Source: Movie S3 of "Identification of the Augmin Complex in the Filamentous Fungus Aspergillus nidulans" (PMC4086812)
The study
In animals and plants, augmin is a protein complex that brings the microtubule nucleator γ-tubulin to existing spindle microtubules. Yeasts lack augmin genes, and fungi nucleate microtubules strongly from the spindle pole body, their centrosome equivalent. The authors study an Aug6-like gene in Aspergillus nidulans by tagging, biochemistry and gene deletion, and ask what it does in mitosis.

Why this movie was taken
It compares living hyphae with and without the aug6 gene. Left panel, labelled WT: control; right panel, labelled aug6-delta: aug6 deleted. Both express mCherry-tubulin, shown in greyscale, which reports microtubules, including those of the mitotic spindle. Spinning-disc confocal imaging at 24°C in minimal medium; each frame is a maximum projection of 5 z-sections 0.25 µm apart. Frames are 20 s apart; the printed clock runs from 0 to 440 s (23 frames). Scale bar (black, bottom right) 2 µm.

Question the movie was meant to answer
How do spindle microtubules and the course and timing of mitosis in hyphae without aug6 compare with those in the control?

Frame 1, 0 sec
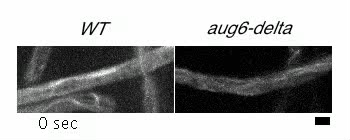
Each panel follows a hypha of *Aspergillus nidulans*, a tube whose compartments hold several nuclei in shared cytoplasm. In interphase, long cytoplasmic microtubules run along the hypha and serve as tracks for motors carrying vesicles and positioning nuclei. In this fungus, free tubulin is known to be kept out of interphase nuclei. At mitotic entry it floods in as nuclear pores partly disassemble, while the cytoplasmic array breaks down. Spindle pole bodies embedded in the nuclear envelope, carrying γ-tubulin, then nucleate a spindle inside each nucleus, and neighbouring nuclei often divide nearly together.

The experiment asks whether Aug6 matters here. If it acts like its animal and plant relatives, losing it could thin the spindle or slow mitosis; if the pole bodies suffice, mitosis should look nearly normal.

Neither hypha has a recognisable spindle yet. The control still has an interphase-type array, with mCherry-tubulin in a long, strong filament, probably a bundle, along the hyphal axis. The aug6-deleted hypha also holds cytoplasmic filaments, the longest running several micrometres along its cortex, but they stand out less from the diffuse tubulin. Its array may be sparser or already coming down before mitosis. The two panels have clearly different background levels, so expression or display scaling could also explain the weaker signal, and this frame alone does not show a defect.

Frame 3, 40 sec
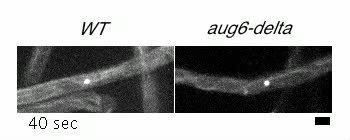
Both hyphae have entered mitosis: tubulin is polymerising into a compact young spindle while the cytoplasmic array comes down. In the control, the axial bundle still runs to the future spindle site at 20 s. By 40 s an intense mCherry-tubulin spot about 1 µm across sits there, and the bundle has lost much of its strength but still leaves weak streaks on either side of the spot. The bundle was probably anchored at that nucleus's spindle pole body. Entry of tubulin into the nucleus would then let γ-tubulin on the duplicated poles nucleate many short microtubules, still too close together to resolve as a bar.

The aug6-deleted hypha shows a faint dot beside a long cortical filament at 20 s and an equally compact, strong spot at 40 s, with cytoplasmic filaments likewise remaining. Spindle assembly therefore starts without Aug6, and in both hyphae it begins before the cytoplasmic array is fully gone. The one-frame lead means little, since the two clocks need not be aligned to the same mitotic stage, and the saturated spots cannot reveal modest differences in microtubule number.

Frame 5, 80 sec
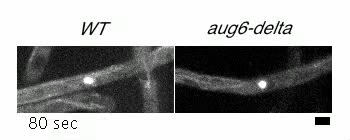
Both spindles are gaining microtubule polymer faster than their poles are separating, so this is still early assembly. The mCherry-tubulin mass in the control grows from about 1.1 to 1.4 µm long and is at most slightly oval, perhaps the first hint of a bipolar axis. In the aug6-deleted hypha it enlarges from roughly 0.7 to 1.0 µm but stays round. Growth is steady across both 20-s steps, probably because γ-tubulin at the spindle poles keeps nucleating short microtubules as tubulin accumulates in the nucleus. Aug6 is evidently not required for this build-up.

The round shape need not mean failed pole separation: a short spindle tilted toward the viewer would look the same, and saturation widens both spots. The mutant spindle also shifts about 0.6 µm along the hypha, perhaps with the nucleus.

Weak cytoplasmic streaks persist beside the young spindle in both the control and the mutant, so disassembly of the old array is still incomplete in each. Filaments in a hypha beside the control suggest it is still in interphase.

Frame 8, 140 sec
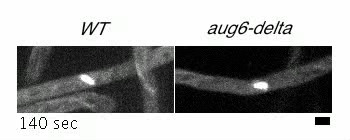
Both spindles have become clearly bipolar: in each nucleus the spindle pole bodies are now far enough apart for the microtubules to resolve as a short bar. The control spindle lengthens from about 1.4 to 2.2 µm, gradually until 120 s and then faster. The aug6-deleted one stays nearly round through 100 s, becomes slightly oval by 120 s and reaches about 2.0 µm at 140 s. Sliding of antiparallel microtubules by kinesin-5 (BimC in this fungus) probably drives the poles apart. A spindle rotating into the image plane could exaggerate the late jumps, especially in the mutant.

Pole separation therefore does not require Aug6, and the mutant's round spot was not a lasting monopolar spindle. The control spindle lies steeply across its hypha at 120 s and obliquely at 140 s, so its earlier slight elongation did not predict a stable axis; it is pivoting, probably with few astral microtubules to hold it.

The last cytoplasmic streaks have now largely given way to diffuse tubulin in both hyphae, in the control only after 100 s, so both arrays are mostly disassembled, while the control's neighbour keeps its filaments.

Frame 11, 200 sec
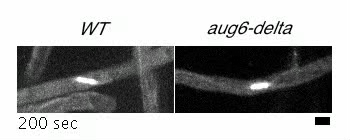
Both spindles keep lengthening as their pole bodies move apart, and both remain single, straight bars, so the aug6-deleted nucleus builds a coherent bipolar spindle too. The control grows from about 2.4 to 3.1 µm and the mutant from about 2.1 to 2.8 µm, a similar average rate of roughly 0.7 µm/min. The mutant gains mostly by 160 s, then nearly pauses, but tilt in depth could produce such uneven steps.

Both bars also look slimmer, probably because antiparallel microtubules slide into a longer, narrower bundle rather than simply adding polymer at the poles; saturation prevents a comparison of microtubule number. Without a chromosome marker, metaphase and early anaphase cannot be separated.

The control spindle swings closer to its hyphal axis, while the mutant already lies near its own and only wobbles. As length increases, the narrow tube may itself favour alignment, with any astral microtubules too faint to see here.

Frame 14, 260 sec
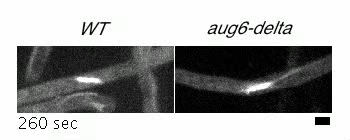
The aug6-deleted nucleus is probably entering anaphase: its spindle pole bodies now support astral microtubules in the cytoplasm as the spindle elongates faster. Its bar changes little until 240 s (about 2.7 to 2.9 µm), then reaches about 3.8 µm by 260 s and becomes slimmer. A short mCherry-tubulin stub leaves one pole at 240 s; by 260 s a filament runs about 4 µm from it along the hyphal cortex, while the opposite pole bears short, splayed stubs. That extension would fit plus-end growth at roughly 10 µm/min, although a fainter line already lay along that margin, so capture of an existing microtubule is possible.

The mutant spindle also swings into line with the long filament, as if cortical dynein were pulling on it, though pushing or tilt could contribute. Astral microtubules can evidently form without Aug6.

The control lengthens slowly, from about 3.1 to 3.6 µm, aligning further without visible asters. It is probably still before rapid anaphase; a lag of a frame or more is not evidence of altered timing.

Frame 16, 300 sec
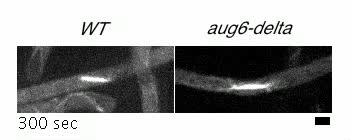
The aug6-deleted spindle is now elongating as in anaphase B, with antiparallel microtubules probably sliding apart: it lengthens from about 3.8 µm to 4–4.7 µm by 280 s, its splayed end making the edge uncertain, then to roughly 5.3 µm and slimmer by 300 s. Nearly all the outward movement is at one pole, which travels about 2 µm along the hypha while the other barely moves.

The long cortical filament fades at 280 s and is gone by 300 s, consistent with depolymerisation. Short, splayed astral microtubules remain at both poles, so the asters are being remodelled. Because the spindle swings out of that filament's line and extends away from it, sustained pulling along it, as I suggested earlier, now looks less likely. Dynein may pull at the moving pole's aster, but sliding against a restrained opposite pole fits too.

The control spindle fluctuates without clear net elongation: about 3.5 µm at 260 s, 3.1 µm at 280 s and 3.8 µm at 300 s, changes that tilt in depth could produce. It shifts about 0.7 µm along its hypha and slims slightly. It is probably still before rapid anaphase, while the mutant's rapid elongation shows that this step does not need Aug6.

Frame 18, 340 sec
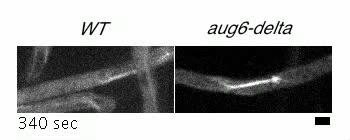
Both nuclei are now in anaphase B, with their spindles thinning as antiparallel microtubules probably slide apart and lose polymer. The control first stays near 3.5–3.8 µm at 320 s while short astral stubs appear at both poles. By 340 s its trailing end has moved about 3 µm along the hypha, and a thin bundle at least 4.5 µm long runs up to the crossing hypha. A fainter streak lies beyond, in line with it. This may be the spindle's far part, so its length is only a minimum, or it may be another nucleus's microtubules. Unequal dynein pulling on the new asters could carry the spindle like this, as could cytoplasmic flow; neighbouring hyphae stay put. Its mCherry-tubulin signal drops sharply, consistent with a thinner bundle, although leaving focus would also dim it.

The aug6-deleted spindle lengthens from about 5.3 to 6.4 µm, then slows to about 7 µm. The pole that led until 300 s stalls and fans filaments along the hypha, while the opposite pole moves outward by about 1.2 µm at 320 s and then gathers a compact aster. Robust asters and late elongation thus do not need Aug6.

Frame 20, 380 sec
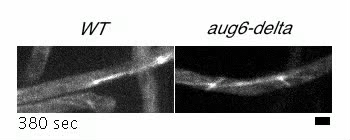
Both nuclei are in late anaphase B. The aug6-deleted spindle measures about 7 µm at 340–360 s and about 9.4 µm at 380 s, the increase coming nearly all from one pole moving outward, the one that had been stalled. Astral microtubules already reached several micrometres ahead of that pole at 360 s, so cortical dynein probably pulled on them, although sliding could also push the pole out. In other filamentous and smut fungi, laser cutting and genetics support pulling on astral microtubules, with dynein driving fast elongation in the smut fungus (PMC5192431).

The mutant's brightest spindle segment is now a stretch between the poles, with weaker tubulin toward each. This is probably the shrinking antiparallel overlap between the two half-spindles. Single filaments at both poles now angle back or across the hypha, so the asters are still being remodelled.

The control's near pole brightens and backs away slowly, by less than 1 µm, and a line runs from it under the crossing hypha to a spot that becomes intense by 380 s. If that is its other pole, the control spans about 9 µm, similar to the mutant. The returning brightness suggests that much of the dimming at 340 s was loss of focus.

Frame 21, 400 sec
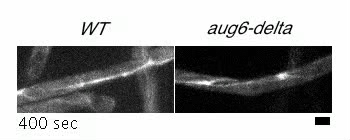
The aug6-deleted nucleus remains in late anaphase B while its central spindle thins. The brighter stretch of mCherry-tubulin between the poles weakens to faint strands that still run most of the way between them, while both poles remain intense and only slightly farther apart (about 9.5 to 10.3 µm). Loss of antiparallel overlap and depolymerisation would explain this, though part of the bundle could have left focus. The asters are changing too: angled filaments give way to a streak along the hypha at one pole and a compact spot at the other.

The control spindle remains a continuous, thin bundle. Both presumed poles move about 1.5–2 µm the same way along the hypha, while their spacing stays near 9–9.5 µm. This shared movement supports one spindle being carried bodily, perhaps by unequal dynein pulling or cytoplasmic flow. About 8 µm beyond the near pole, an intense spot with a splayed filament appears. It probably belongs to a neighbouring nucleus's pole body, which would fit nuclei sharing the cytoplasm dividing nearly together. The control's stronger central bundle fits its later anaphase onset.

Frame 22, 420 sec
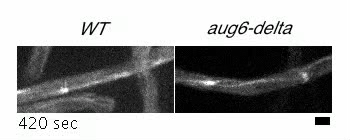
The aug6-deleted spindle is still in late anaphase B, with one pole making a rapid outward step. That pole travels about 3 µm along the hypha while the other shifts only about 0.6 µm the same way, taking their separation from about 10.4 to 12.8 µm. The lead has thus passed back to the pole that had been nearly still since 320 s. A filament now lies along the cortex ahead of it, so dynein pulling on astral microtubules is a likely driver. Its mCherry-tubulin spot becomes weaker and smaller, by aster disassembly or loss of focus. A thin central bundle still joins the two half-spindles.

The control's near pole moves about 2.4 µm outward, away from the crossing hypha, with a short astral stub across the tube. The presumed far pole is no longer a compact spot, so total length is uncertain, but a brighter stretch between may be the remaining antiparallel overlap. Long anaphase spindles with asters therefore persist in both hyphae.

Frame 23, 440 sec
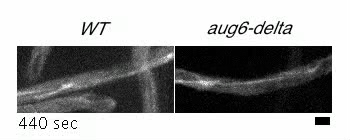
Both hyphae are probably approaching mitotic exit, with the late-anaphase arrangement of compact poles joined by a bundle giving way to looser filaments along the tube. In the control, the near pole's intense spot and cross-tube stub are replaced by an oblique streak about 2 µm long, and new filaments run along the hypha on its outer side. The bundle behind it fades to a faint, patchy line, consistent with loss of the antiparallel overlap.

In the aug6-deleted hypha, the trailing pole dims and splays into filaments, while the leading pole is no longer a distinct spot. A continuous line still runs along the hypha to a slightly brighter tip about 14 µm from the trailing pole, either a still longer spindle or new cytoplasmic microtubules. Poles drifting out of focus could explain part of this, and without a nuclear marker mitotic exit is not proven.

Both spindles went from a compact spot at 40 s to this stage by 440 s. In this single pair, then, losing Aug6 causes no obvious failure of assembly, bipolarity or elongation, and no gross delay. Pole-body nucleation may suffice, though subtle differences in microtubule number or chromosome segregation cannot be excluded.

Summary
Spindle assembly in *A. nidulans* converts an interphase array into an intranuclear bipolar spindle, with γ-tubulin at the spindle pole bodies the likely main nucleator. At 0 s the control hypha holds a long microtubule bundle, and the aug6-deleted hypha weaker filaments. By 40 s each has a compact mCherry-tubulin spot, which gains polymer and resolves into a short bipolar bar of about 2 µm by 140 s, while leftover cytoplasmic filaments disappear in both. Both spindles then lengthen slowly to roughly 3–3.5 µm by 240 s, while the control pivots.

The mutant grows astral microtubules at 240–260 s and elongates quickly (about 5.3 µm at 300 s). The control stays near 3.5 µm until 320 s and follows by 340 s. Antiparallel sliding, probably helped by dynein pulling on asters, drives this anaphase B. At 380 s both span about 9 µm, if the control's far spot is its pole, and the mutant reaches about 12.8 µm at 420 s. By 440 s compact poles have given way to looser filaments, suggesting approaching mitotic exit in both hyphae.

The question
The movie answers partly. Without aug6, the hypha still assembles a spindle (40 s), makes it bipolar (140 s), elongates it (300 and 380 s) and starts to lose its compact poles (440 s), in about the same 400 s as the control. There is no gross defect or delay. The mutant's earlier rapid elongation, by roughly 60–80 s, is not evidence of faster mitosis: this is one spindle per strain, and the clocks may not be aligned to the same stage. In the companion Movie S1, a nucleus with GFP-tagged Aug6 takes about 7 min from resolved poles to fast pole separation, longer than either spindle here, so single spindles vary, although the tags could slow it. Saturated signal, focus changes and different display scaling hide modest changes in microtubule number. Chromosome segregation is not shown. Subtle roles for Aug6 therefore remain open.

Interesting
1. Poles move unequally. In the mutant one pole leads until 300 s, the other to 320 s, the first again by 380 s and the second at 420 s; the control spindle travels about 3 µm between 320 and 340 s. Alternating pulling on asters could explain this. Laser cutting in other filamentous fungi supports such pulling, and in a smut fungus dynein drives fast elongation (PMC5192431). Confidence is moderate, because flow and tilt also fit. Pole markers, laser-cut asters and dynein mutants in both strains would test it.

2. Asters become clearly visible only around rapid elongation (240–260 s in the mutant, 320 s in the control). Cytoplasmic nucleation at the pole bodies may switch on at anaphase onset. Confidence is moderate, since early asters could be too faint to see. Imaging plus-end EB1 with a chromosome marker would test it.

3. Cytoplasmic and spindle microtubules overlap at both ends of mitosis. Weak filaments linger beside the young spindle until about 100–120 s in the control as well as in the mutant, and filaments along the hypha return by 400–440 s while a thin bundle remains. Tubulin may thus be shared between the two arrays rather than switched abruptly. Confidence is moderate, with one hypha each. Timing many mitoses against entry of tubulin into the nucleus and re-import of a nuclear marker would test it.

